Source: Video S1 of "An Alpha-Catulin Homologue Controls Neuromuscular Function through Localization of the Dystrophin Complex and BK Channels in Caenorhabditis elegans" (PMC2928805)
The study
The authors use a genetic screen in the nematode Caenorhabditis elegans to look for genes that act with slo-1, which encodes the BK potassium channel (gated by voltage and calcium), and test what these genes do in muscles and neurons.

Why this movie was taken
To compare the locomotion of two strains side by side. Left ring: slo-1(ky399gf), a gain-of-function mutant of the channel. Right ring: slo-1(ky399gf) animals that also carry eg1167, an allele of ctn-1, which encodes an α-catulin homologue. Whole worms are seen as dark shapes on a bright agar plate under a dissecting microscope; there is no fluorescent marker. The thick dark arcs are two copper rings embedded in the agar. In the paper's speed assay, about fifteen adult hermaphrodites (30 h after L4) per strain were kept off bacteria for 15 min, then filmed for 2 min at 500 ms intervals; that this movie uses exactly those settings is likely but not stated. No clock or scale bar is shown.

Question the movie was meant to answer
How do the animals of each strain move, and does locomotion differ between the two rings?

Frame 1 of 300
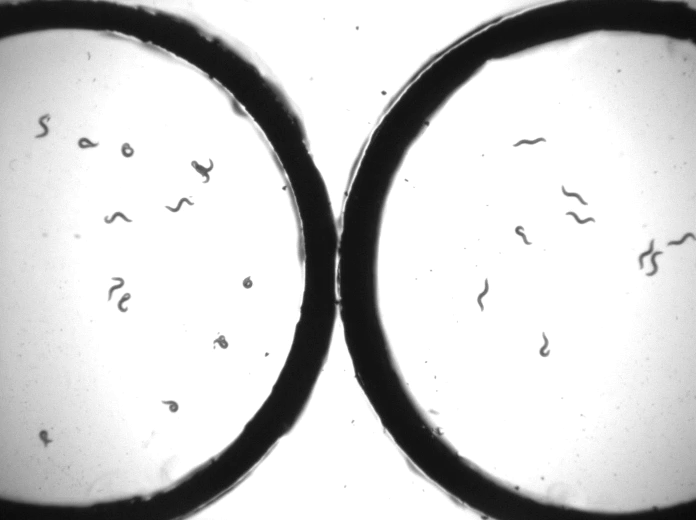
A crawling worm bends because body-wall muscles contract on one side while the opposite side relaxes. Cholinergic motor neurons excite the contracting side and GABA neurons inhibit the other, and the alternation travels along the body as a wave that pushes against the agar. SLO-1 tempers this circuit: when depolarization and calcium coincide, it lets potassium out, which repolarizes the membrane and, as known from other work, limits transmitter release at nerve terminals and excitability in muscle. A gain-of-function channel should open too readily and damp both cells. The experiment asks whether altering CTN-1, the α-catulin homologue, changes that effect, perhaps because CTN-1 helps position or support the channel; the copper, which worms avoid, keeps each strain in its ring.

At the start the strains already hold different postures. Most slo-1(gf) animals are curled into loops or tight hooks, with only a few in open waves, suggesting that dorsal and ventral contraction are poorly balanced along the body. Most slo-1(gf);ctn-1 animals hold shallow, regular sinusoids, as coordinated crawlers do, though two are hooked at one end. Hooks can also belong to normal turns, and a single frame cannot show speed, so whether the double mutants travel better remains open.

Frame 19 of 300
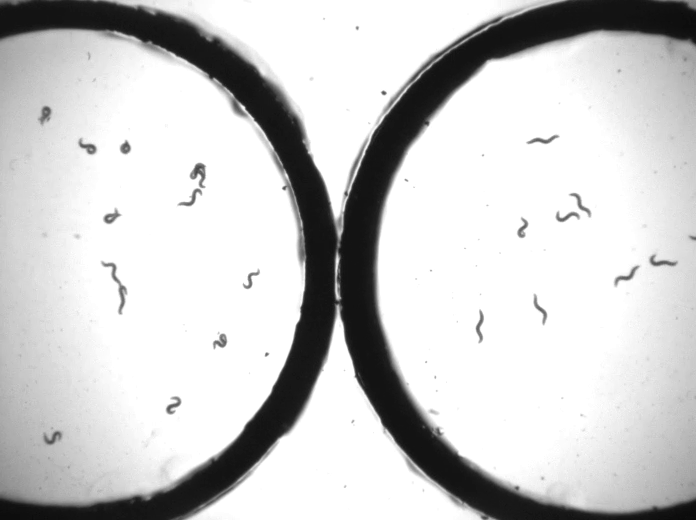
The double mutants turn their bends into travel, whereas slo-1(gf) animals change shape with little progress. Three slo-1(gf);ctn-1 animals advance roughly a body length with shallow waves, implying that alternating dorsal-ventral contraction travels along the body well enough to push against the agar. The hooked animal nearest the bottom straightens and crawls away, so its hook was transient. Another folds into a C and changes heading, and one of the upper pair backtracks, so steering and reversal still work.

The slo-1(gf) animals are not paralysed: some coils open into S shapes and two neighbours extend, but others tighten into loops and most shift less than half a body length. Their muscles can still contract; what fails is probably the propagation or balance of contraction. This fits loss of CTN-1 function relieving excessive SLO-1 damping, though locomotion alone cannot say whether in neurons, muscle or both, and the interval is short.

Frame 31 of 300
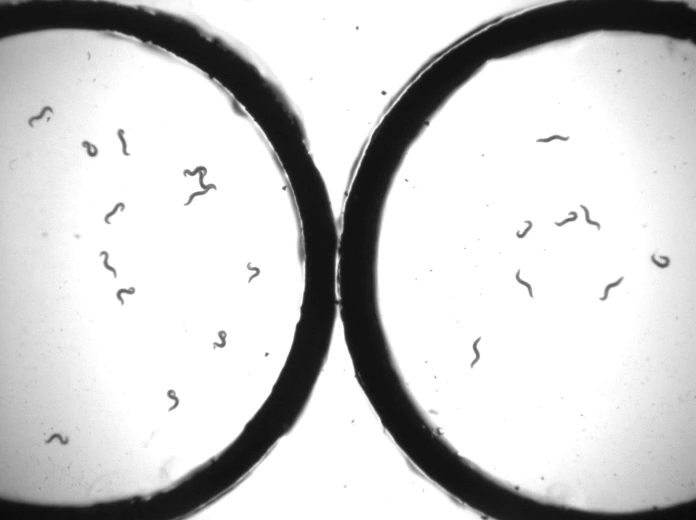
The slo-1(gf) animals can release their coils, but doing so barely moves them. Three of the upper loops open into S shapes or a nearly straight body, so opposing muscle can still contract and the coils are not a locked contraction. Others stay hooked or curl again, and most shift less than a quarter of a body length. This supports the earlier guess that excess SLO-1 current weakens the ordered head-to-tail spread of bending more than it abolishes contraction.

Two slo-1(gf);ctn-1 animals crawl about 0.7 to 0.8 body length and a third about half, keeping shallow waves. Three others fold deeply: two close into loops and then reopen, while the one farthest to the side curls almost into a ring. Worms recently taken off food often make such sharp turns, so these are probably reorientations, though residual SLO-1 damping could contribute. Deep bends therefore do not separate the strains; sustained travel between bends does so better.

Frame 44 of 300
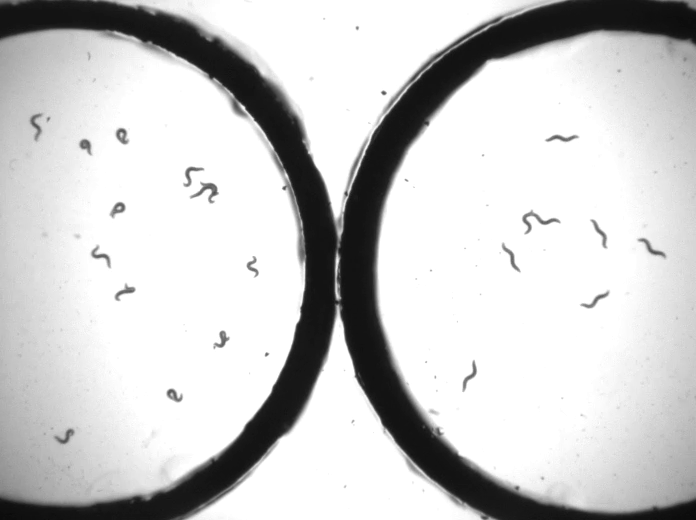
The ring-shaped slo-1(gf);ctn-1 animal at the far side completes a turn: it unrolls into a C, then a hook, and ends in a regular sinusoid. The double mutant folded beside the central pair also opens into an S. This strengthens the reading of their deep bends as reorientations, since the opposite-side muscles take over and restore the travelling wave. Meanwhile several siblings keep shallow waves and cover roughly half to nearly a whole body length, although the uppermost one advances only slightly, so speed varies within the strain.

In slo-1(gf) the sequence runs the other way for three animals: a nearly straight one, an S-shaped one and a hooked one each close into a loop almost in place. Uncoiling there is thus often temporary. Probably excess SLO-1 current weakens the opposing contraction that should end a bend and pass it along, so the bend deepens rather than travels. Whether weak motor-neuron output or weak muscle response is responsible cannot be seen here.

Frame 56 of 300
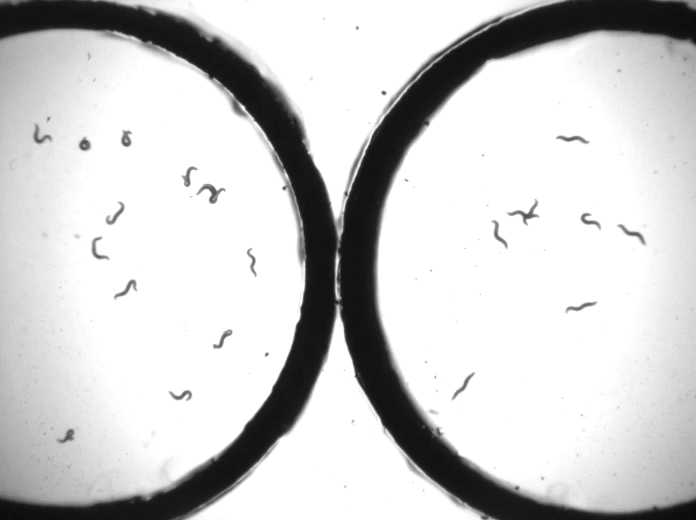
The slo-1(gf) animals now mostly release their bends, yet still go almost nowhere. Four loops or tight folds open into S or W shapes, and the animal nearest the copper relaxes into a shallow wave, but each stays within about half a body length of its start. One loop tightens to a compact ring, its neighbour opens into a hook and closes again, and the lowest animal curls up. The last note's picture of bends simply deepening is therefore too narrow: coils form and release at different times in different animals. Because even well-shaped waves yield little travel, the fault probably lies partly in passing bends along the body in sequence.

Among slo-1(gf);ctn-1 animals, two crawl about 0.6 to 0.7 body length while keeping their waves, and most others cover roughly 0.3 to 0.4. The central pair cross bodies, and one neighbour bends its leading end into a C, probably starting a turn. The double mutants' advantage persists, though their speed remains uneven.

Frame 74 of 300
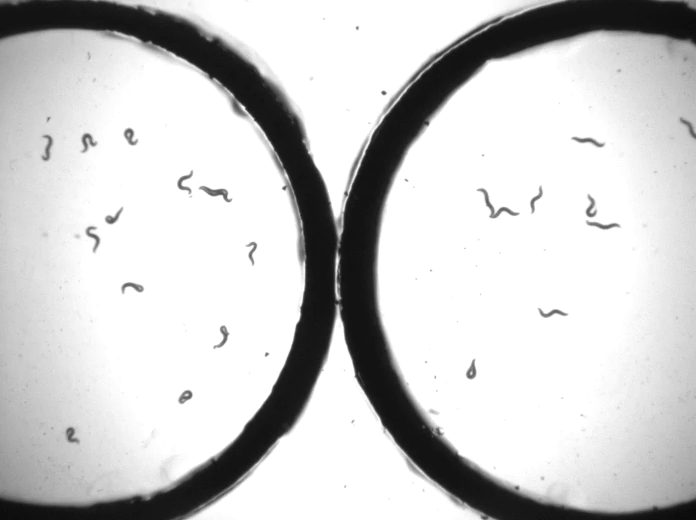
The slo-1(gf);ctn-1 animals keep alternating travel with sharp reorientation. Three of them crawl close to a body length with an intact wave, the central pair separate, and another enters from beyond the field edge. The animal that was bent into a C opens to an S, hooks again, closes into a loop and is already releasing it, so opposing muscle takes over within a few frames. The lowest one goes from nearly straight to a closed loop, probably a turn beginning, though its release is not yet seen.

Several slo-1(gf) animals also change bends: the compact ring unfolds into a W, two animals lying on each other near the copper straighten into shallow waves side by side, and a C becomes an S. Meanwhile an S-shaped sibling closes into a loop, and all remain within about half a body length. Because both strains can form and release deep bends, muscle force is probably not the main limit. Poor sequencing of activation along the body fits better, although weaker force transmitted to the agar is not excluded.

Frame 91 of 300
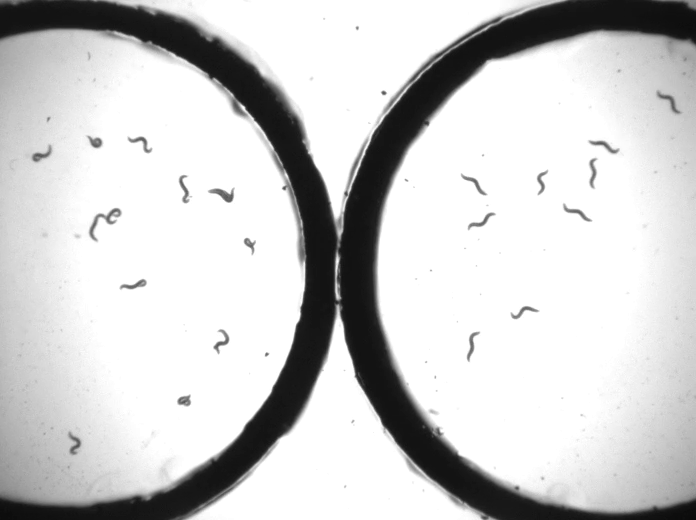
The slo-1(gf);ctn-1 animals finish their turns and return to travel, so at this moment all the visible ones hold open waves. The lowest stays looped at first, then unrolls through an S into a regular sinusoid and crawls off by about three quarters of a body length. This release, missing in the last note, supports reading its loop as a turn. The folded animal likewise straightens and covers about a body length. Most siblings advance half to a full length, so opposing muscle regains control and the wave resumes soon after a deep bend.

In slo-1(gf), bends still form and dissolve without progress. Three animals open from loops or hooks into S shapes or waves, while several others tighten, and one ring loosens only to close again almost in place. The contrast now lies in what follows uncoiling: probably, excess SLO-1 current leaves motor neurons, muscle or both unable to sustain the ordered alternation that carries a wave along the body.

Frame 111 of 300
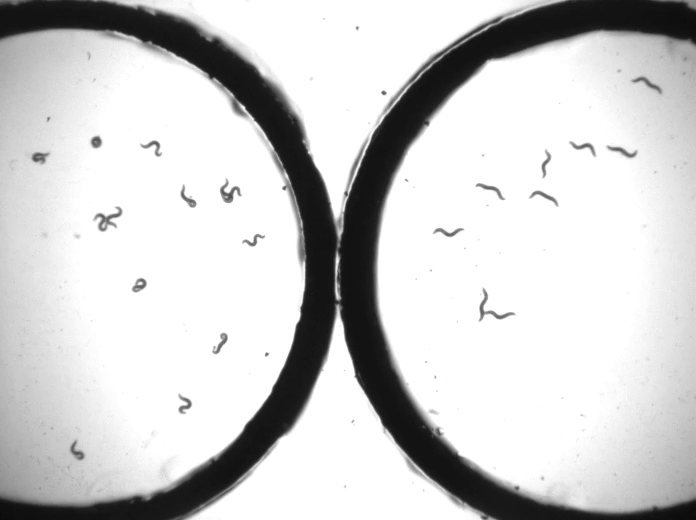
The slo-1(gf);ctn-1 animals can now be followed through a whole reorientation. One bends from an open wave into a hook, folds almost double, and unrolls into a shallow wave with little delay. This strengthens the turn interpretation: probably strong bending on one side is promptly ended as opposing muscles take over. Several siblings crawl about a body length and others roughly half to two thirds. Near the bottom, two meet; one keeps sliding past while the other nearly stops on contact, perhaps a touch response or simple obstruction.

In slo-1(gf), two compact loops open into S or W shapes, but other animals fold, hook or close into rings, and none clearly travels more than about half a body length. One looped animal tightens into a disc and remains there. Because release and tightening coexist across the ring, excess SLO-1 current probably leaves bends poorly coordinated rather than permanently locked. Whether CTN-1 acts through neurons, muscle or both remains unresolved.

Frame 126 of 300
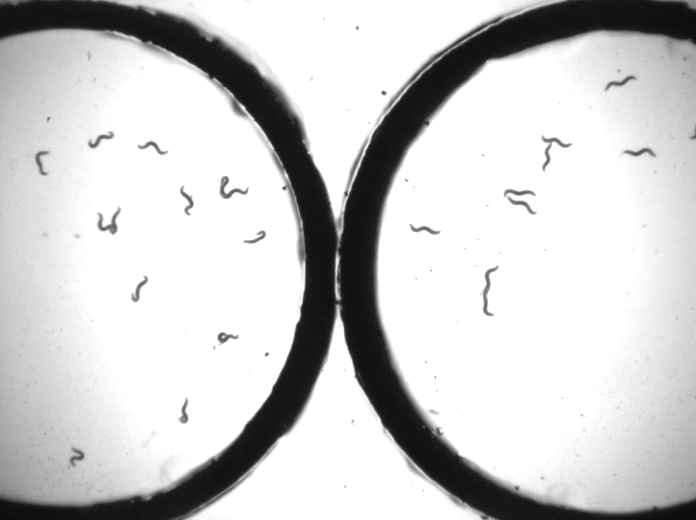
The slo-1(gf);ctn-1 animals keep their propulsive wave going even when they meet. Two central animals approach head-on and slide past side by side, each moving roughly 0.6 to 0.9 body length. Their bending rhythm evidently survives contact. In the lower pair, the animal lying crosswise bends sharply and lines up along its neighbour as both advance; it is probably steered by touch or held by the water film. Three others cover roughly 0.6 to 0.7 body length. By contrast, one animal nearly stops before a crawling sibling reaches its end, so that pause probably began spontaneously rather than as a touch response.

In slo-1(gf), several bends release: the tight disc stays closed at first, then opens through a hook into an S, so it was not locked. A loop becomes an S, another a C, and a hook unrolls. Meanwhile, two animals form terminal loops, and none travels more than about half a body length. Relaxation and re-bending thus continue without productive wave propagation, consistent with excess SLO-1 current disrupting their coordination.

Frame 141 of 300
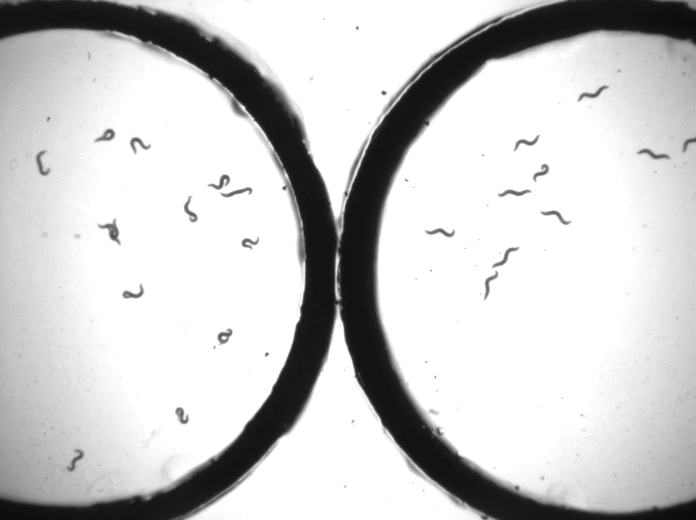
One slo-1(gf);ctn-1 animal appears to run an avoidance sequence. Its end was touching a sibling; it withdraws from the contact, folds through an S and a C, and curls the formerly touching end. If that end is the head, this fits a touch-triggered reversal leading into a turn, which needs sensory input, backward command and motor output all working. A spontaneous reversal is also possible. The sibling crawls off by about three quarters of a body length, as does the uppermost animal, and one of the central pair goes slightly farther, while others manage about half. The second central animal advances, then slips back slightly. The end-to-end pair keeps moving in tandem and comes apart, so contact does not hold them together.

In slo-1(gf), bending now mostly deepens: several S-shaped or hooked animals close one end into a loop, and an existing loop tightens to a ring. The lowest opens to an S, and the C-shaped one barely changes. Tightening without travel again suggests that bends fail to pass along the body, probably because excess SLO-1 current weakens the opposing drive.

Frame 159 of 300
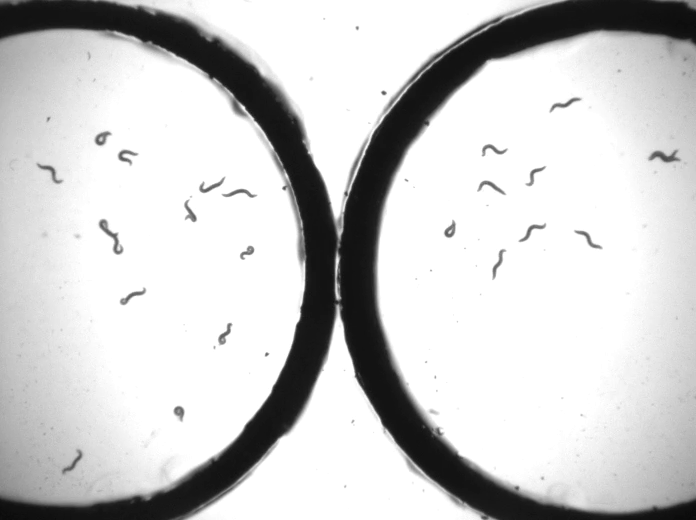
The slo-1(gf);ctn-1 animals restore their travelling wave after deep bends. The animal that had just withdrawn from contact closes into a loop, then unrolls into an S: its turn finishes and opposing muscle takes over, though which end is the head and what triggered it remain unclear. A neighbour begins a similar sequence, bending through a U and an S into a closed loop whose release is not yet seen. Five others crawl about three quarters of a body length to slightly over one. At the field edge two meet and end up lying across each other, so their progress may be limited by contact.

In slo-1(gf), several bends release without travel: a ring unfolds into an S, a hooked animal extends almost straight, and a C opens to an S. One loop opens to a C and closes again in place, while others tighten. The last note's shift toward deepening bends was therefore not lasting. Shifts of at most about half a body length still fit poor propagation of bends better than inability to relax.

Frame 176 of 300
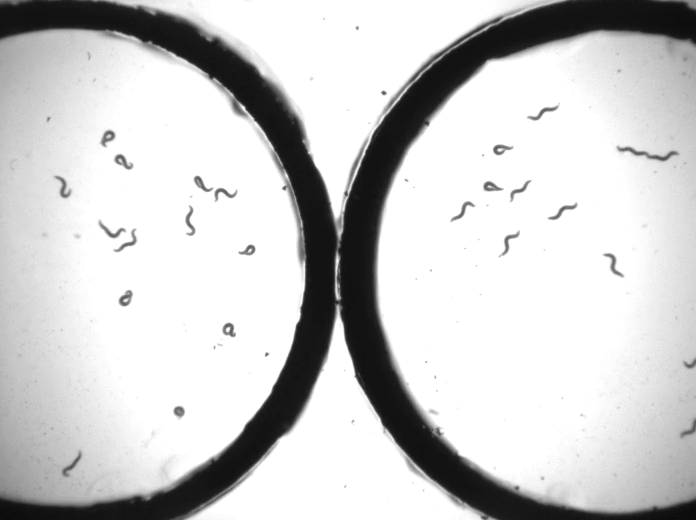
The slo-1(gf);ctn-1 animals go on pairing deep turns with travel. The looped animal whose release was still missing opens through a hook into an S and crawls off about 0.6 body length, which supports reading its loop as a turn. Two siblings then fold from open waves into loops, one quickly at the very end, and neither has released yet. Two others cover about 0.9 body length, while the uppermost hesitates before moving. The overlapping pair slides into an end-to-end line, mostly because one crawls along the other, so contact did not block propulsion as I suggested.

In slo-1(gf), the touching animals uncoil and separate and a folded one opens to an S, but two animals pass through an S only to loop again, and the lowest ring tightens into a disc. Displacements stay near half a body length or less. Uncoiling without sustained alternation again points to poor wave propagation, probably from excess SLO-1 current.

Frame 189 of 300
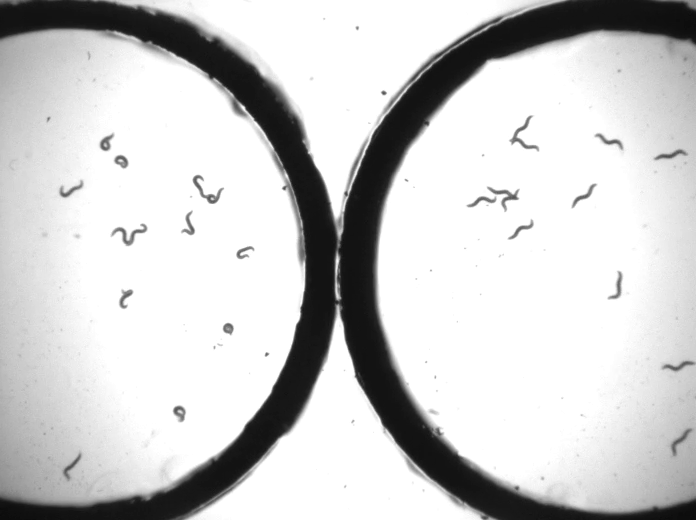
The slo-1(gf);ctn-1 animals release both loops left closed in the last note, supporting their reading as turns. One unrolls promptly into an S, re-forms a wave and crawls about 0.6 body length. The other stays closed slightly longer, opens through a hook and extends into a sibling; the touched sibling bends sharply, perhaps pushed or responding to touch. The uppermost animal advances until it meets the first unrolled worm. Others cover roughly half to two thirds of a body length, and the end-to-end pair separates, mainly because one animal leaves, so locomotor drive persists around these contacts.

In slo-1(gf), several loops open into hooks or C shapes without clear travel. One passes through an S but curls again, while another loop tightens into a disc. The lowest disc is only beginning to loosen. The two mid-ring animals that had just separated touch again end to end. Opposing contraction can therefore interrupt a coil, but probably under excess SLO-1 current it is not followed by ordered alternation. The strain difference persists; the cells responsible remain unresolved.

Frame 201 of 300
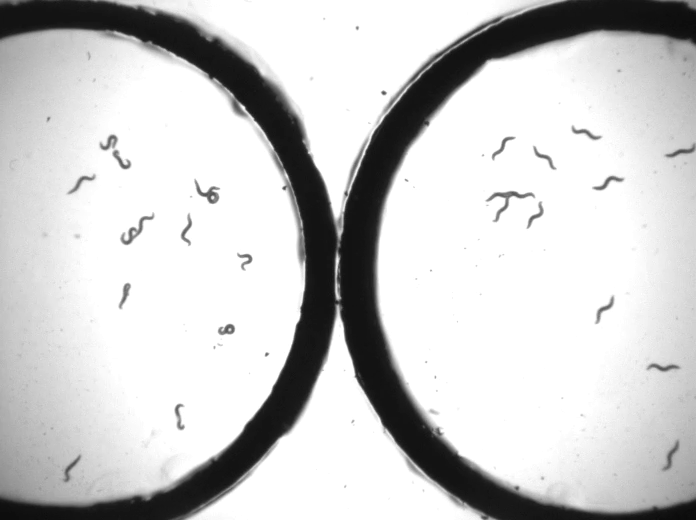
The slo-1(gf) animals now mostly release their coils together, yet the release still buys them almost no travel. The disc stays closed for most of the interval and then opens into a tight double curve. The lowest loop unrolls into an S, the upper pair of loops loosens, and a hooked neighbour extends into a wave. Meanwhile, one of the two animals touching at mid-ring curls an end beside its partner, and another keeps a loop. All stay within about half a body length, and the lowest animal barely moves despite a shallow, open posture. Coiling therefore cannot be the only brake: excess SLO-1 current probably also lowers the drive that generates and propagates bends, although this animal lies only about a body length from the copper, which could also discourage it.

The slo-1(gf);ctn-1 animals all hold open waves. The upper pair parts as each crawls about 0.65 body length, three others cover 0.6 to 0.7, and the rest less. In the cluster, the sharply bent sibling unfolds and backs or crawls partly clear, while two others slide alongside each other, so contact altered its posture only briefly.

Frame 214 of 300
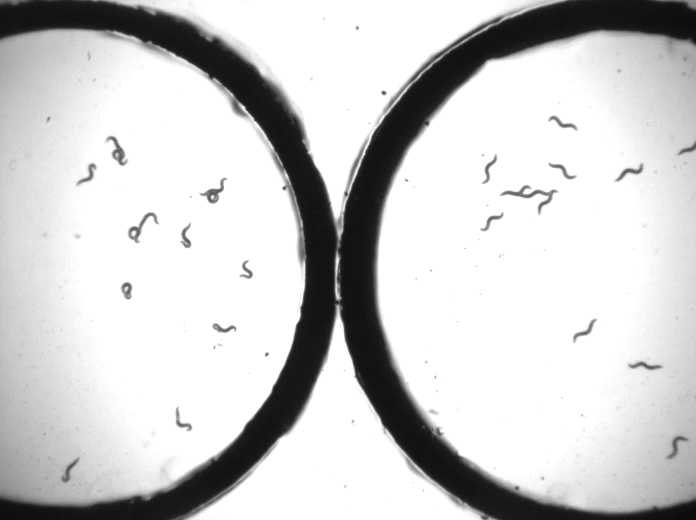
The slo-1(gf) animals lose the shared release seen in the last note, as several re-coil almost where they lie. The folded animal at mid-ring closes into a ring, the lower of the upper pair forms a loop, and the hooked neighbour that had extended curls one end again. Opposing muscle still wins elsewhere: the tight double curve unfolds stepwise into a shallow wave with one curled end, and a hook becomes an S. None shifts more than about half a body length. The lowest animal again stays open but nearly stationary, which supports the guess that excess SLO-1 current lowers locomotor drive as well as coordination.

All the clearly visible slo-1(gf);ctn-1 animals keep open waves without looping, and most crawl about 0.5 to 0.7 body length, although the lowest only creeps as it deepens a bend at one end. In the cluster, one animal crawls free, another pushes in from the side, and the overlapping pair keeps sliding. Sustained wave propagation therefore still separates the strains.

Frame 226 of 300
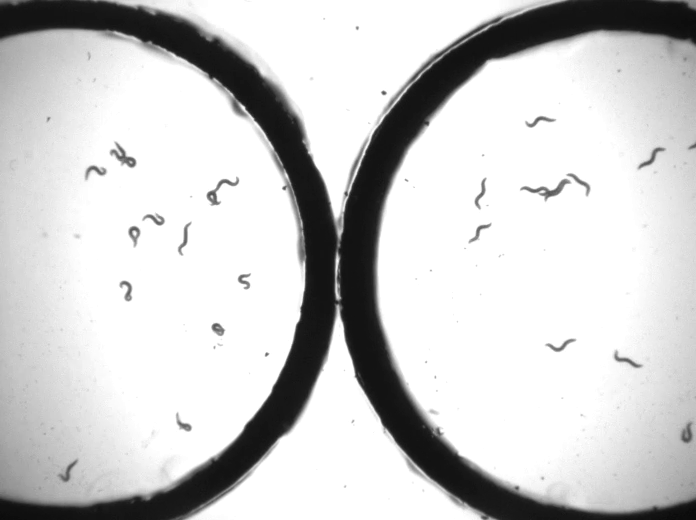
The slo-1(gf) animals keep trading one bend for another without travelling. The animal that had unfolded from its disc first curls one end, then closes into a disc again in the same place, so its release did not restore a crawling wave. Its L-shaped sibling closes one end into a loop. Elsewhere opposing muscle regains control: a mid-ring animal opens from a figure-eight to a hook, a neighbour straightens into a shallow wave, and two touching animals separate while one stays looped. The lowest animal remains open and barely moves, again suggesting that excess SLO-1 current probably reduces locomotor drive as well as coordination.

Most freely crawling slo-1(gf);ctn-1 animals cover about 0.5 to 0.7 body length with waves intact. The lowest instead bends through a U into a closed loop, probably a turn, though its release is not yet seen. In the cluster, the animal pushing in sideways swings into line with its siblings, perhaps guided by touch or held by the water film.

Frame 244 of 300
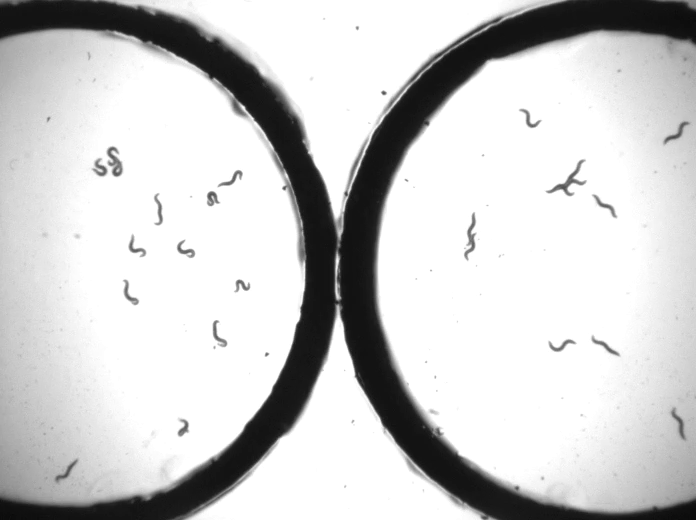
The slo-1(gf);ctn-1 animals can reverse, turn and resume crawling, so their locomotor program switches direction without losing its wave. The looped animal at the field edge opens through a hook into a shallow wave, supplying the release missing from the last note and supporting its reading as a turn. One lower animal moves a short way, then backs up to nearly its starting place with its bends intact, probably a reversal; low net travel here does not mean failed propagation. Three others cover about 0.65 to 0.9 body length, one of them catching and overlapping its slower sibling. One animal leaves the cluster by nearly a body length.

In slo-1(gf), the disc unfolds through an S into an L and a ring opens to a hook, but a shallow-wave animal curls up and an S-shaped one loops, then reopens. Most shift less than half a body length, and the lowest, though open, hardly moves. Bends still form and release without sustained propulsion, as excess SLO-1 current would probably produce.

